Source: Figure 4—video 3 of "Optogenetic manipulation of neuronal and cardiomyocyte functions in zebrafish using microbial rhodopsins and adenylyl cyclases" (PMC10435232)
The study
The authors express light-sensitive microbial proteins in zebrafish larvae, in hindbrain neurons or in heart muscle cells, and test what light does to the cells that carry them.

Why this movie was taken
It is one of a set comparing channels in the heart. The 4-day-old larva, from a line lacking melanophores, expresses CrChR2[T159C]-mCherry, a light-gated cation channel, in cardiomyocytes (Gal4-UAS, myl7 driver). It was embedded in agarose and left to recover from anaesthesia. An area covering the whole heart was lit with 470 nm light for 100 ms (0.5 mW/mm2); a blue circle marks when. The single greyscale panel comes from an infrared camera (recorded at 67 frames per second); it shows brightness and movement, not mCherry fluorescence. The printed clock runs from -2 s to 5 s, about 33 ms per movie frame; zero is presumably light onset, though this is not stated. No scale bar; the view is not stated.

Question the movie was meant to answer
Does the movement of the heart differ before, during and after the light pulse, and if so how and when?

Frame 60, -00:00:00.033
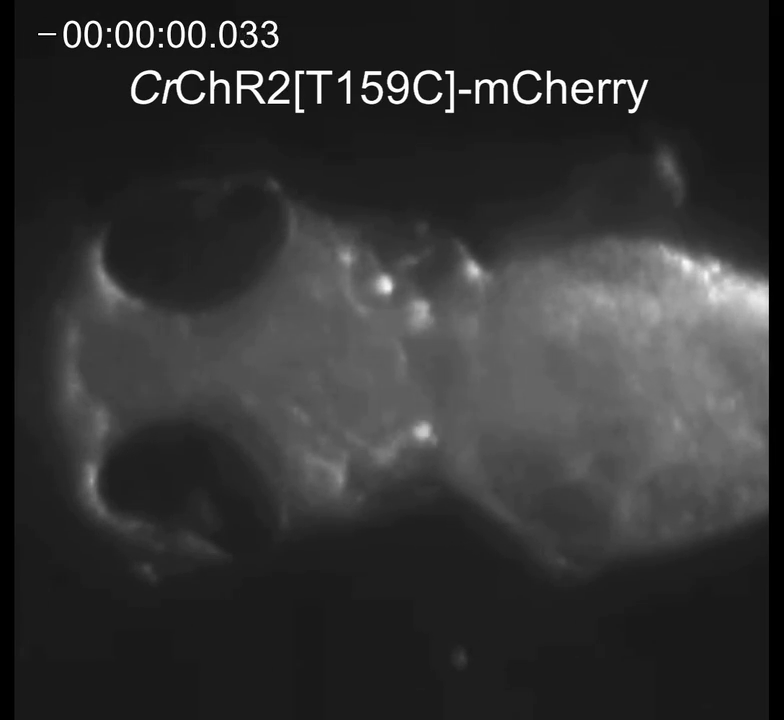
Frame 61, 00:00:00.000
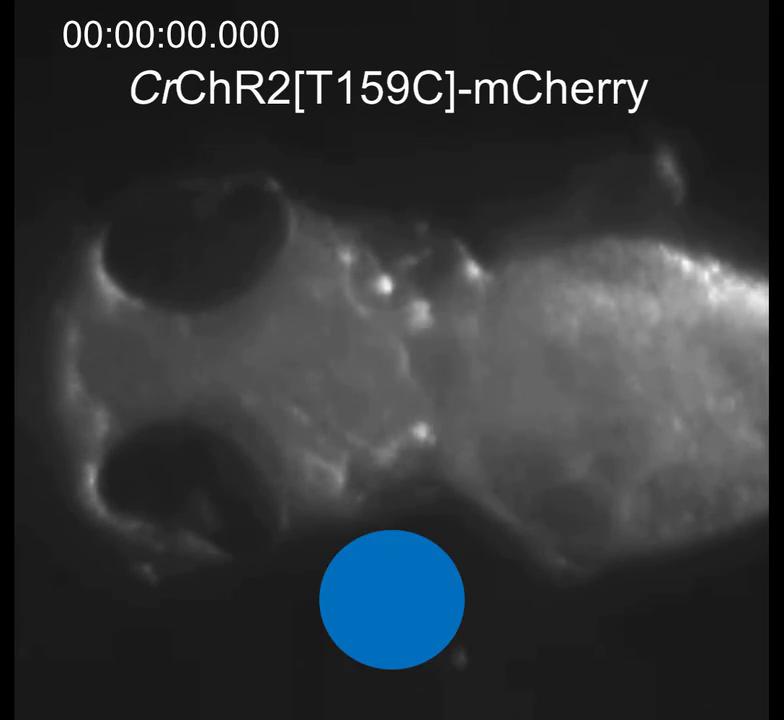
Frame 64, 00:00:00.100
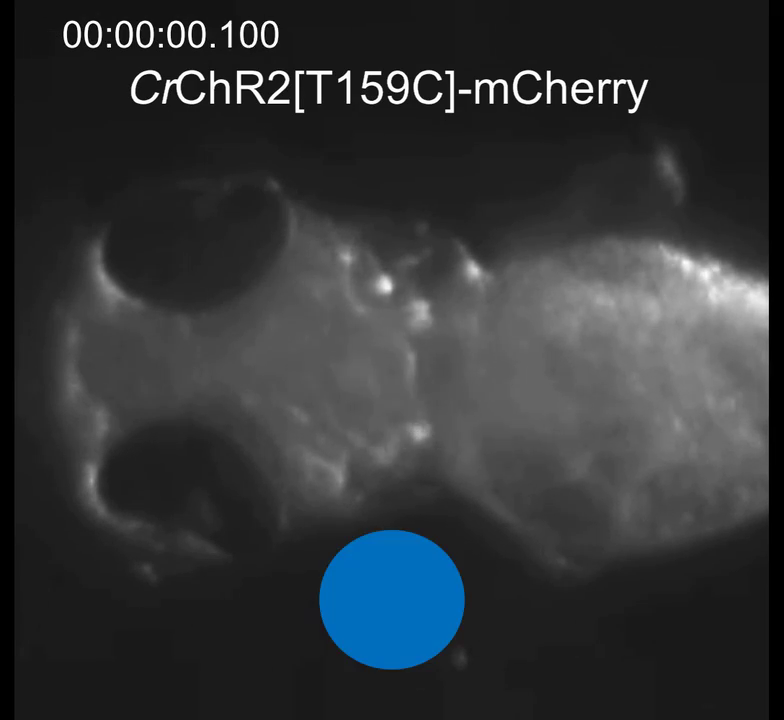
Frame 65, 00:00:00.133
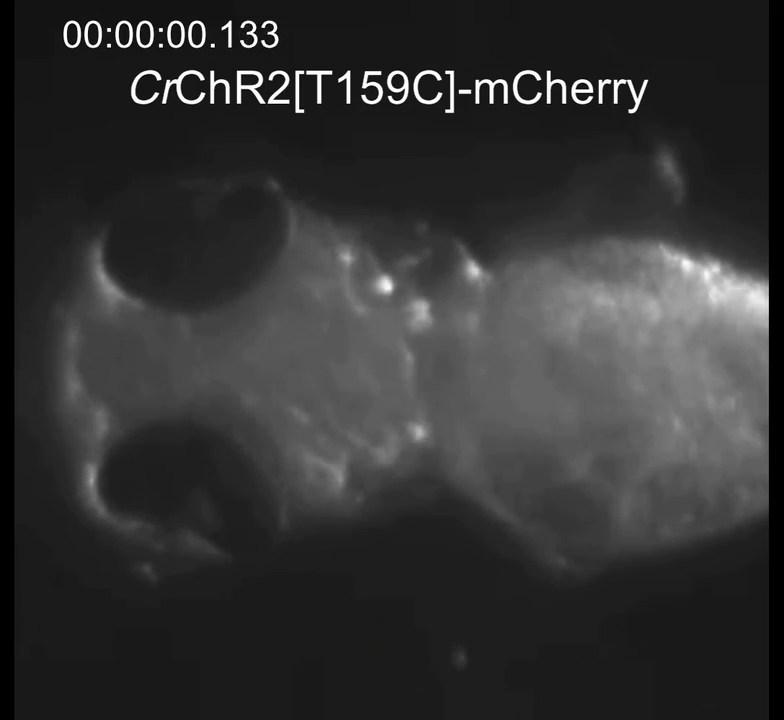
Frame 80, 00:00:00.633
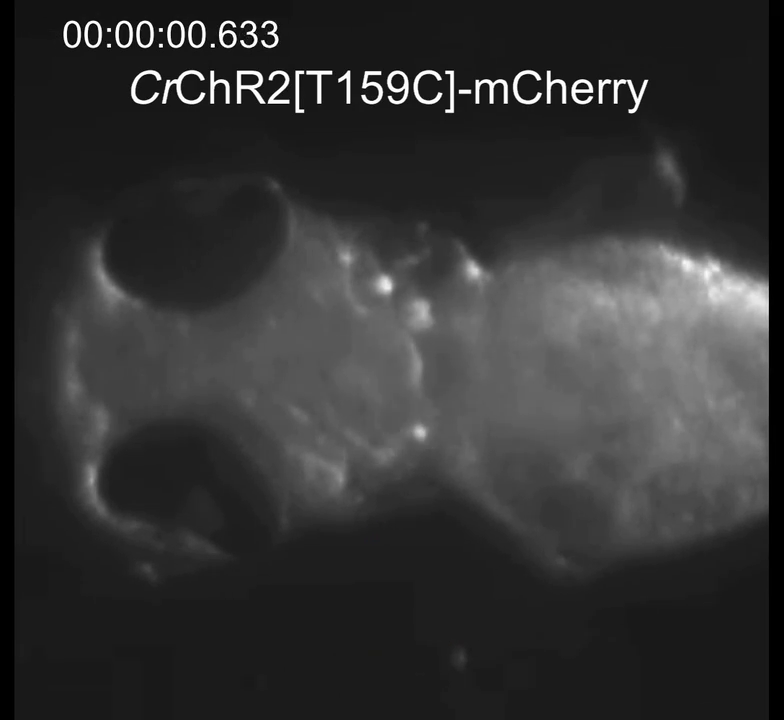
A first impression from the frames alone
An early side-tissue cycle with no wall bulge: possible backward conduction or a refractory-delayed inflow beat. Seen (notes at full sampling): this tissue brightens early and darkens by about 0.20-0.27 s, but the wall does not bulge afterwards. In ordinary beats the darkening accompanies a bulge. Inference: if this tissue reports the inflow chamber, that chamber beat early against a contracted ventricle. It apparently followed the early wall withdrawal by roughly 0.1 s, although light covered the whole heart. Two new readings could explain the lag: the light-evoked ventricular beat conducted backward into the atrium, or the atrium had just contracted naturally and could fire only when its refractoriness ended. Simple tugging by the withdrawing wall is a third possibility.

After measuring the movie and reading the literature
Early side-tissue pulse in a missed heartbeat
After a flash of light made one fish larva's heart empty early and miss one filling, a bright spot beside the heart gave a single incomplete pulse about 40 ms ahead of schedule, but the pulse also fell exactly when the heart wall was furthest withdrawn, so the movie cannot say whether it was a beat of the inflow chamber or a tug by the wall.

The question is whether the inflow chamber beat early after the light. The movie cannot settle it: no signal is assigned to a chamber, and the one test that might have excluded a simple tug did not.

What is seen comes from one trial. Each cycle, a bright spot beside the lower end of the heart wall shifts tailward 52 +/- 6 ms before the wall bulges (19 of 19 ordinary beats). The light came just as a filling began. The wall bulged at 0.018 s, was withdrawing by 0.097 s, and did not bulge again until 0.601 s. The heart therefore emptied early and missed one filling.

Within that gap the spot pulsed once, peaking at 0.249 s and dark by 0.300 s, later than the first reader stated. Its shift exceeds all mid-cycle values. It was incomplete: pattern match 0.45 against 0.87-0.97, with the corner that brightens before every filling silent.

Two accounts remain close. For tugging, the spot peaks when the wall is furthest back, in 19 of 19 ordinary beats and in this event to within a millisecond by interpolation. However, filling normally ends that withdrawal, so the coincidence need not be causal. The spot went dark while the wall was still back, and in the recovery beat it pulsed with the wall already creeping outward. A fixed delay after withdrawal also fails, 102 ms normally against 152 ms, though the wall's own minimum was equally late.

For an early inflow beat, the interval to the recovery pulse is a normal 0.321 s after a shortened 0.280 s. Later beats run 34-41 ms ahead of the old rhythm, against 5 ms or less in undisturbed stretches. Spot pulses alone project back to 0.259 s, a 10 ms mismatch. The silent corner speaks against it.

I put tugging, with a separate pacemaker advance, slightly ahead (0.47 against 0.42). If it was an inflow beat, direct light on the pacemaker is simplest; backward conduction and release from refractoriness gain no particular support, but whole-heart light leaves both open.

The event repeats in 0 of 5 other movies; only GtCCR4 was testable, and its rhythm moved late instead of early. A shift of the same sign is thus not a rule across channels. The paper's supplement shows longer CrChR2 arrests too, so one missed filling is not general.

The figures and passages read treat the heart as one luminosity signal. Light control of the 4-dpf zebrafish pacemaker, and drug-induced backward conduction, are known. What remains is one unreplicated, ambiguous case of familiar electrophysiology.

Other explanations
(1) A modestly early inflow-chamber (atrial) beat against a withdrawn ventricle, all routes together about 0.42. FOR: event to recovery pulse is 0.321 s, one normal cycle, after a shortened 0.280 s; running the later wall rhythm back gives 0.250 s, or 0.259 s from spot pulses alone, a 10 ms mismatch. AGAINST: weak pattern, silent corner, exact match to wall minimum. Routes: light directly advancing pacemaker or atrium, about 0.30; backward conduction from ventricle, about 0.07 (the 0.15 s lag and 87%-of-cycle interval give it no particular support, but whole-heart light leaves it open); release from atrial refractoriness, about 0.05 (no refractory period measured). (2) The tug prediction of a fixed delay after wall withdrawal failed: 102 +/- 7 ms in 19 ordinary beats (92-116) against 152 ms; but the wall minimum was delayed equally (151 ms), so this counts against a fixed-delay tug only. (3) Compression, glint or blood-cell noise, about 0.11: the spot is compressed video and a single event, but the centroid exceeds every mid-cycle value.

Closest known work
Nearest: PMC8733579 (passages opened), a review reporting Arrenberg 2010: ChR2 pulses on the sinoatrial ring controlled the rate of 4-dpf zebrafish hearts at 2.7-4.7 Hz. Same age and kind of tool; differs in local, repeated light. It also reports ventricle-to-atrium propagation after astemizole (Tsutsui 2010), by drug and voltage imaging. PMC6749684 (passages opened): light-evoked ventricular extrasystoles in ChR2 mice, by ECG. PMC12900431 (search opening only): optogenetic phase-response curves in human stem-cell heart spheroids. PMC4161048 (one passage opened): voltage and calcium maps of the 4-dpf zebrafish heart; no light stimulation in the passage. What is left as new: in one trial, one missed filling after a whole-heart pulse with an ambiguous side pulse and a roughly 35-40 ms advance of later beats.

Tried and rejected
Other pale patches beside the heart (right patch near x 468, y 322; low right; left edge) are slow, noisy or not clearly tied to the beat. A simple on-schedule beat was considered; the event is about 40 ms earlier than any fit of the last 3-7 pulses. My first draft favoured an early inflow beat; the spot-to-wall-minimum test came out as well for tugging, so I lowered it. In GtCCR4 a bright deflection coincides with the light and was set aside as probable stimulus leakage.

